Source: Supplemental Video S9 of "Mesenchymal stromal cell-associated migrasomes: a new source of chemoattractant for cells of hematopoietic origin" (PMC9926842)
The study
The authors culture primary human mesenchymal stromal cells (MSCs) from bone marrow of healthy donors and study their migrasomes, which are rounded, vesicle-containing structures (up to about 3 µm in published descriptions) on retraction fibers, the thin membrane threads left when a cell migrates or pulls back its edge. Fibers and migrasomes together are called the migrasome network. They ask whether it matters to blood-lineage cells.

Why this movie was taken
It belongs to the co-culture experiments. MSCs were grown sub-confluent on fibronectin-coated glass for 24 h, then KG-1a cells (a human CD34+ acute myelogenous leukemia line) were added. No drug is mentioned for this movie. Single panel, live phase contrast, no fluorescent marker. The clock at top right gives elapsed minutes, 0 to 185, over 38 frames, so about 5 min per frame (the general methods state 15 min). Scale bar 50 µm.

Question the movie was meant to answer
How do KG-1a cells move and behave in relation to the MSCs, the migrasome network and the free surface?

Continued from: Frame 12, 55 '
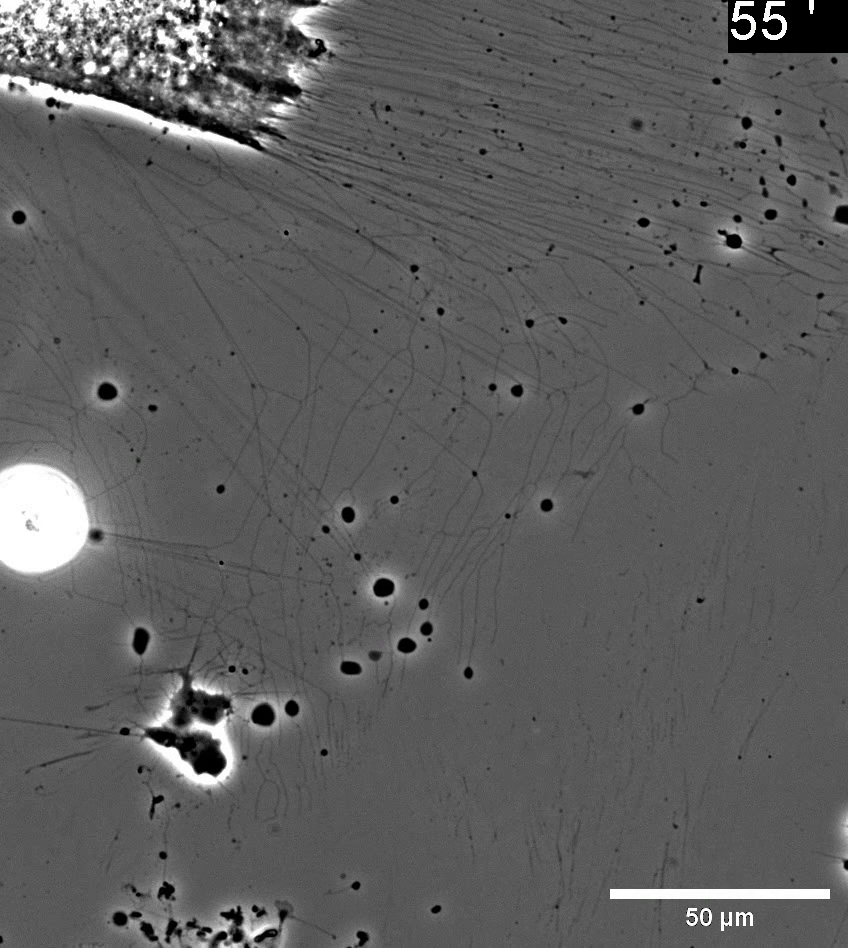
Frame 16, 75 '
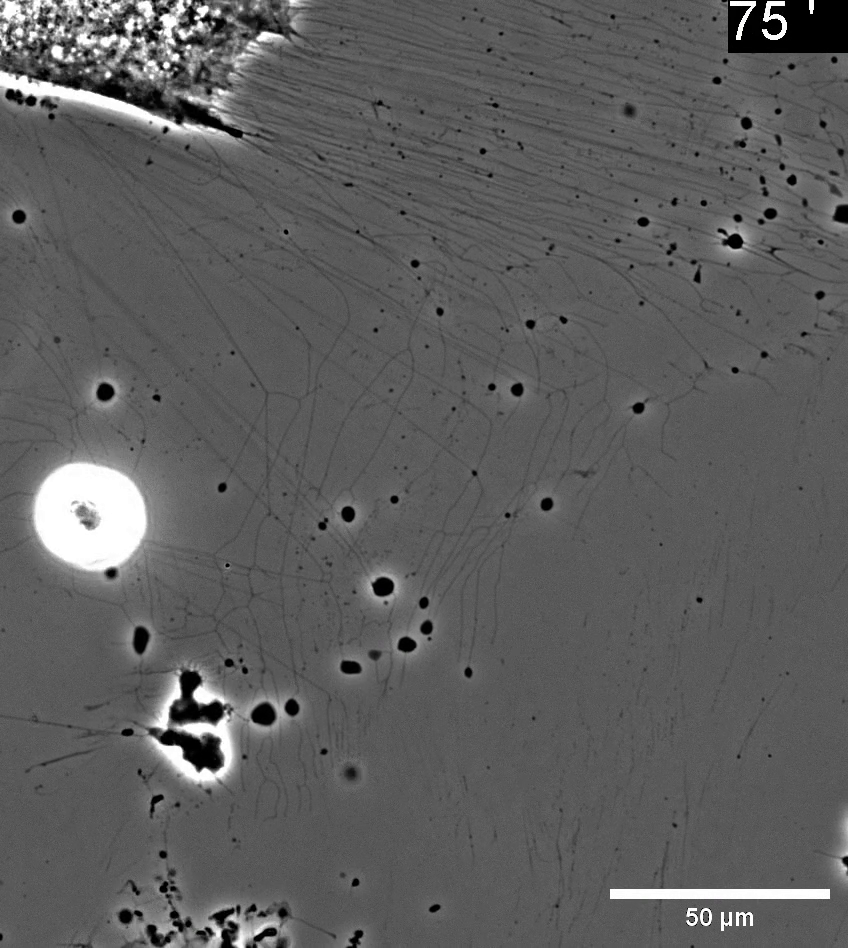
The presumed KG-1a cell has stopped advancing and reversed, apparently held by the tethers it had been pulling. It moved back toward their anchored side by about 6 and then 4 µm, paused, and crept about 3 µm more, far below its earlier 3 µm/min. The towed body travelled the same way, about 15 µm, then jumped back, ending against the cell's margin. A nearby fiber junction shifted about 3 µm away from the cell, as expected if tension fell. Elastic fibers slackening could produce both movements. The bead is a weaker witness: it stayed still during the cell's first step back, then moved about 9 µm outward by 70 min and 7 µm cellward by 75 min. Recoil may have dragged the cell back, but an active turn is equally possible; its nearly round shape does not separate them.

The MSC's serrated margin withdrew roughly 10–14 µm, leaving the lower corner as a tapered spike with its fibers still anchored.

The lumpy body condensed its upper process into a bulb with short spikes by 65 min, then largely stopped changing, so its probing has paused.

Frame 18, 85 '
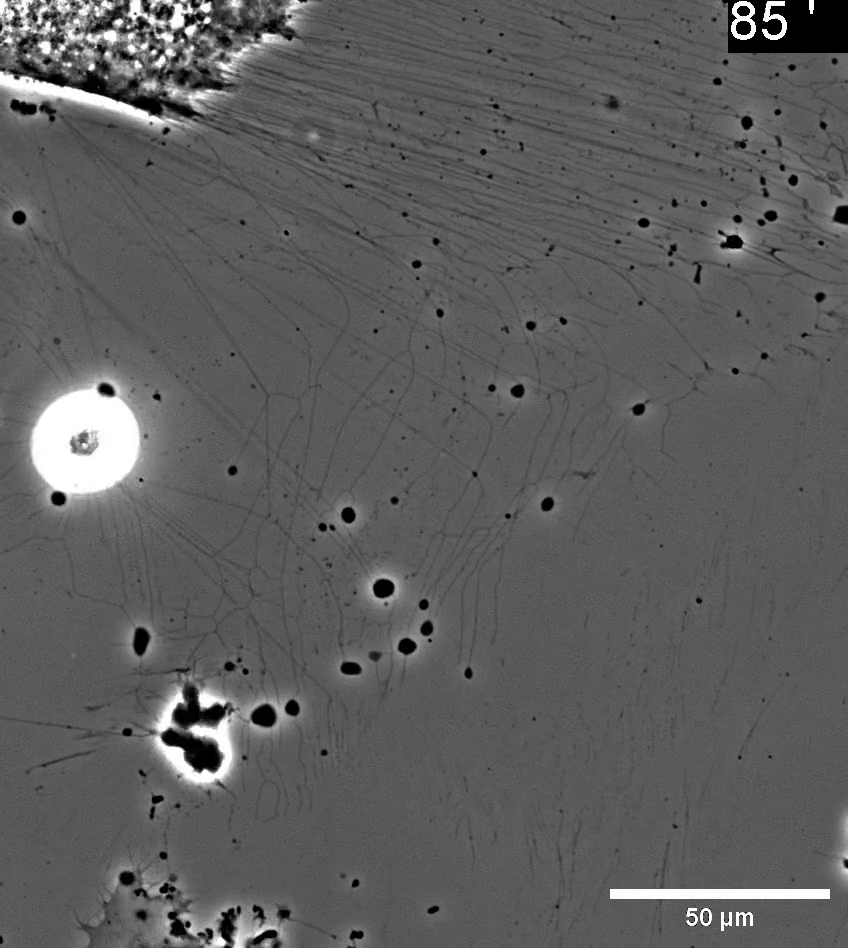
The presumed KG-1a cell has resumed moving, travelling about 9 µm toward the MSC in each 5 min, so the pause was not lasting capture. Many threads now fan from its trailing margin into the branched network, and some join fibers that were there before it arrived. It therefore seems to advance against network tethers, which makes an active turn more likely than recoil alone. The tiny bead slid cellward about 7, then 21 µm, reaching the margin; fiber shortening or surface transport could reel it in, but uptake is not shown.

The dark body emerging at the rear lies exactly where the large rounded body sat before the cell ran over it at 50 min. The cell therefore stood on this body for about half an hour without moving it or taking it up whole. The towed body is no longer visible.

The MSC's lower spike retracted about 9 µm, leaving its fibers attached. The lumpy body partly withdrew its upper bulb, resuming contraction.

Near the lower debris, a thin, spiked lamella has emerged, probably from another spreading cell. A rounded body at its edge moved about 8 µm outward, apparently carried or pushed.

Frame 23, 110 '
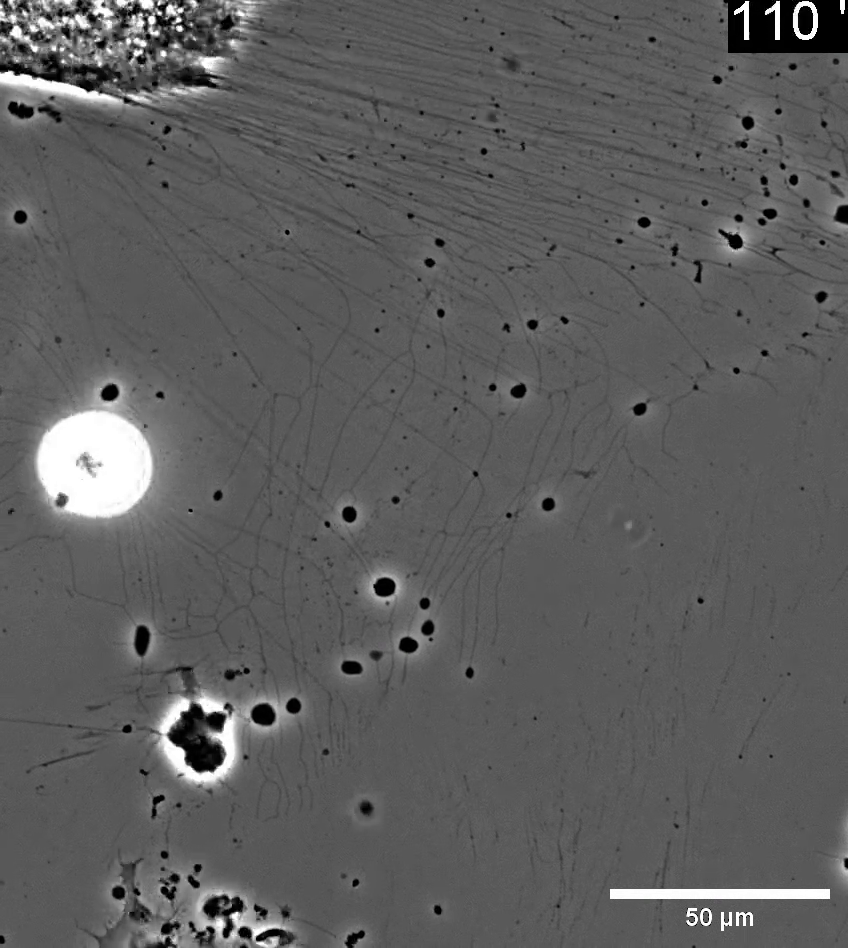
The presumed KG-1a cell has stalled a second time while joined to the network. It advanced about 5 µm more toward the MSC by 90 min, stretching into an oval above a fan of straight threads. It then fell back toward their anchored side, about 7 µm by 95 min and 4 µm more by 105 min, rounded up and barely moved. This makes me less confident that it had broken free at 85 min: tethers under tension probably limit its travel, though loss of its own propulsion fits too.

A body hanging on a nearby fiber shifted about 7 µm largely in step with this retreat, suggesting mechanical coupling. What looks like the same tiny bead left the margin and lay about 10 µm out by 110 min, which argues against uptake. Two large bodies were covered and uncovered without lasting displacement.

The MSC withdrew another 10–14 µm, lengthening its anchored fibers. The lumpy body's upper bulb thinned into a flat process, probably as cytoplasm drained back, and the lower spiked lamella shrank to a narrow strand.

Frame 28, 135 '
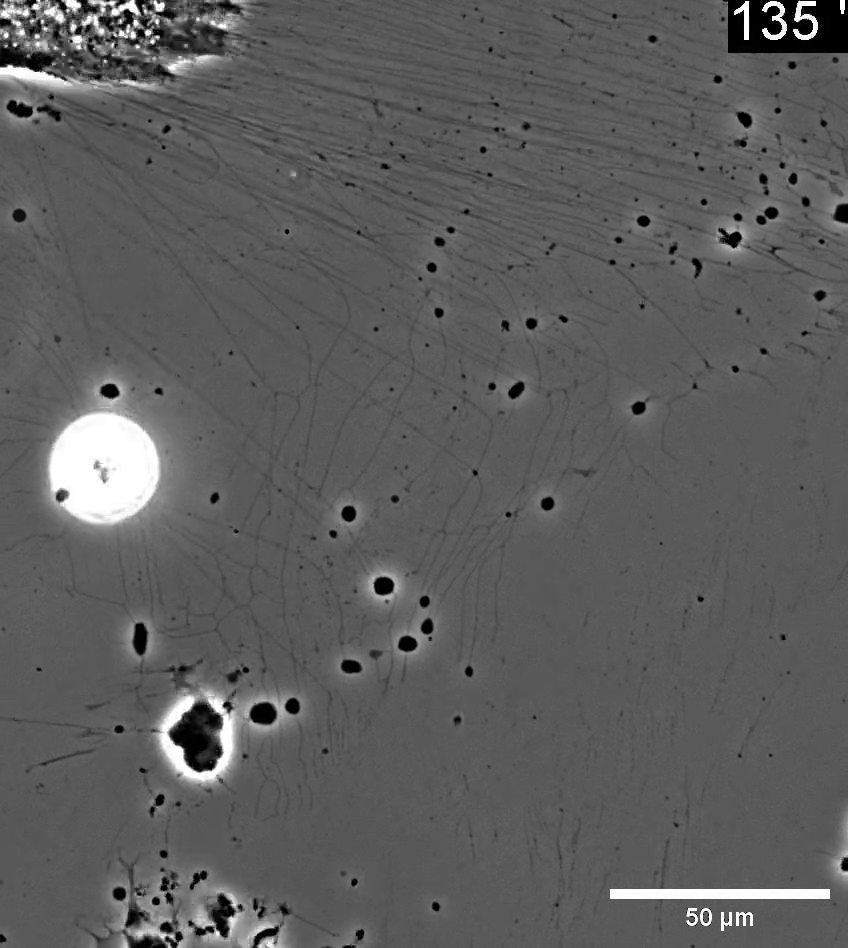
The presumed KG-1a cell stays in place, shifting by no more than about 4 µm per 5 min and ending only 2–3 µm from where it began. It edged about 4 µm toward the branched network at 130 min, then sprang back as far. It stays nearly round, apart from a slight oval at 120 min, and the thread fan still meets its lower margin. Small excursions with returns fit a cell held on elastic tethers, but weak propulsion would look similar. So lasting retention by the network is plausible, not shown.

A tiny bead, perhaps the one seen earlier, was at the margin at 130 min and about 16 µm farther out at 135 min, so contact again did not become capture.

The lumpy body's flat process spread into a spiked lamella around 120–125 min and then shrank, so I was wrong to read it as simply draining. The MSC's lower edge withdrew only about 5 µm in 25 min, with its fibers still anchored.

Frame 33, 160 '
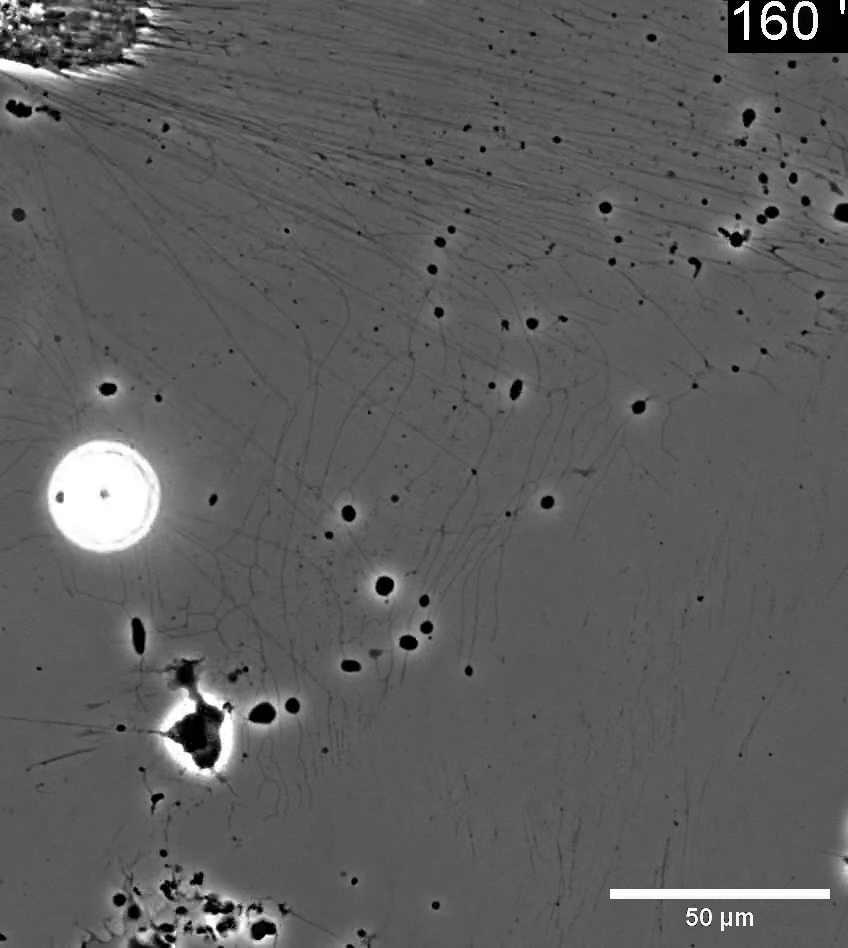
The MSC's contraction has broken through its adhesions again. Its serrated edge crept only a few micrometres until 155 min, then withdrew about 15 µm by 160 min, leaving fibers across the ground it gave up. In that last step, one rounded body on the parallel fibers jumped about 9 µm toward the MSC while close neighbours stayed put. Probably a fiber still joined to the MSC lost a distal anchor or was pulled in, so parts of the network still carry the cell's tension.

The presumed KG-1a cell stays round and drifts about 6 µm in small steps toward the anchored side of its thread fan. This fits slow pulling by tethers or weak propulsion, but not a fixed hold. The body it covered reappears through the cell in the same place, again showing no displacement or whole uptake.

The lumpy body's flat upper process spread again, then thickened by 155–160 min into a dense head on a neck, probably as cytoplasm flowed in.

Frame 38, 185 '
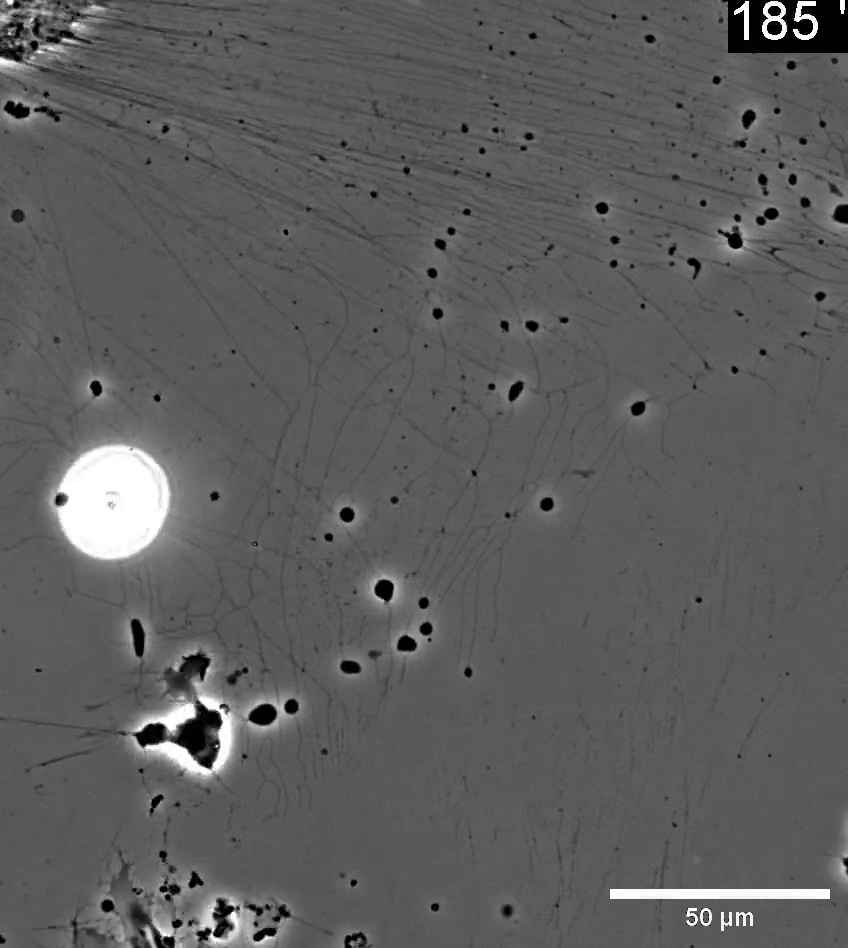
The presumed KG-1a cell remains lodged over the network, still round, moving only 3–4 µm by 170 min and returning by 180–185 min. Having strayed little since about 110 min, it behaves like a cell on elastic tethers, though lost propulsion remains possible. The tiny bead left its margin after 165 min, moved about 23 µm outward by 175 min, then parked. It probably slid along a thread, again without being kept. The body covered at 170–175 min reappeared unmoved.

The MSC withdrew about 15–20 µm, mostly in two steps (by 165 and 175 min), as adhesions probably failed in batches. Its fibers stayed behind, so it is still extending the network. The network already laid down has matured too: four bodies on fibers far from the KG-1a cell have swollen gradually in place since the start, from about 1–1.5 µm to 2.2–2.8 µm. This is how migrasomes are known to grow, by local swelling of retraction fibers (PMC9950420).

The lumpy body pushed out a dense lobe of about 7 µm by 170 min toward the small body on its long fiber, and its upper head flattened into a ragged lamella by 185 min. A spiked lamella also spread again near the lower debris, supporting a live cell there.

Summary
An MSC builds the migrasome network by withdrawing its edge while fiber ends stay anchored. Its margin retreated about 75–90 µm over 185 min, in bursts (0–5, about 50–75 and 155–175 min) separated by creeping. Contraction repeatedly outlasting local adhesions is the likely cause. The fibers stayed behind, bearing rounded bodies, many of migrasome size, several of which swelled in place.

A single presumed KG-1a cell travelled on this network in three phases. It approached at about 4 µm/min (0–10 min), then crossed fibers and bodies at roughly 1.5–3.5 µm/min until 55 min, reaching about 120 µm from its start by 50 min. It turned at 30 and 45 min and briefly had a pointed rear, which favours crawling over drift. It deflected a network fiber at 35 min, and from 45 min threads converged on its rear, at least one joined to a fiber that was there before it came. At 50–55 min it towed a body. It reversed at about 60 min, advanced again at 80–90 min, fell back about 10 µm by 105 min, then stayed within about 10 µm of one place. Elastic tethering probably limited it; lost propulsion remains possible.

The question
Partly answered. The KG-1a cell moved onto the network, explored it, and spent the last 75 min there nearly stationary (110–185 min). A bent network fiber (45–55 min) and a towed body (50–55 min) show that it is mechanically coupled to the network, although some threads may be its own. Bodies it passed over mostly reappeared in place, including one it covered for about half an hour from 50 min, so whole uptake was not seen; smaller transfer would be invisible. It never touched the MSC body, its margin staying some 55–60 µm from the MSC border at its closest (90 min). It was on comparatively bare surface only in the first frames. One cell, with no contact for comparison, cannot show preference or attraction, and its identity is inferred from its refractile shape.

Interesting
First, a tiny refractile bead wandered along threads to the KG-1a margin and back (80–85, 130–135, 165–175 min). It had already moved 5–6 µm per 5 min at 0–10 min and 26 µm at 20–25 min, so the cell need not drive it; sliding, fiber movement or drift near the fibers all fit. I am confident of the motion and fairly sure it was one bead. Label the MSC and KG-1a membranes separately, and inhibit KG-1a actomyosin before co-culture.

Second, bodies wider than about 1.2 µm in the middle of the network rose from roughly 15 to 24. Swelling of migrasomes after deposition explains at least four that grew in place, but settling from the medium also adds bodies (one near the KG-1a cell at 50–55 min). By contrast, a large body on the MSC side of the KG-1a cell, briefly covered at 90 min, narrowed from about 4 to 2.8 µm, mostly after 75 min. It may have lost material or changed shape; uptake by the cell is only a guess. Track TSPAN4-labelled bodies and their volume at shorter intervals.

Third, the lumpy body near the lower debris repeatedly extends and withdraws lobes. It may be a cytoplast-like MSC fragment or a small or dying cell. I am confident it is active, unsure what it is. A nuclear dye, viability probe and MSC label would decide.

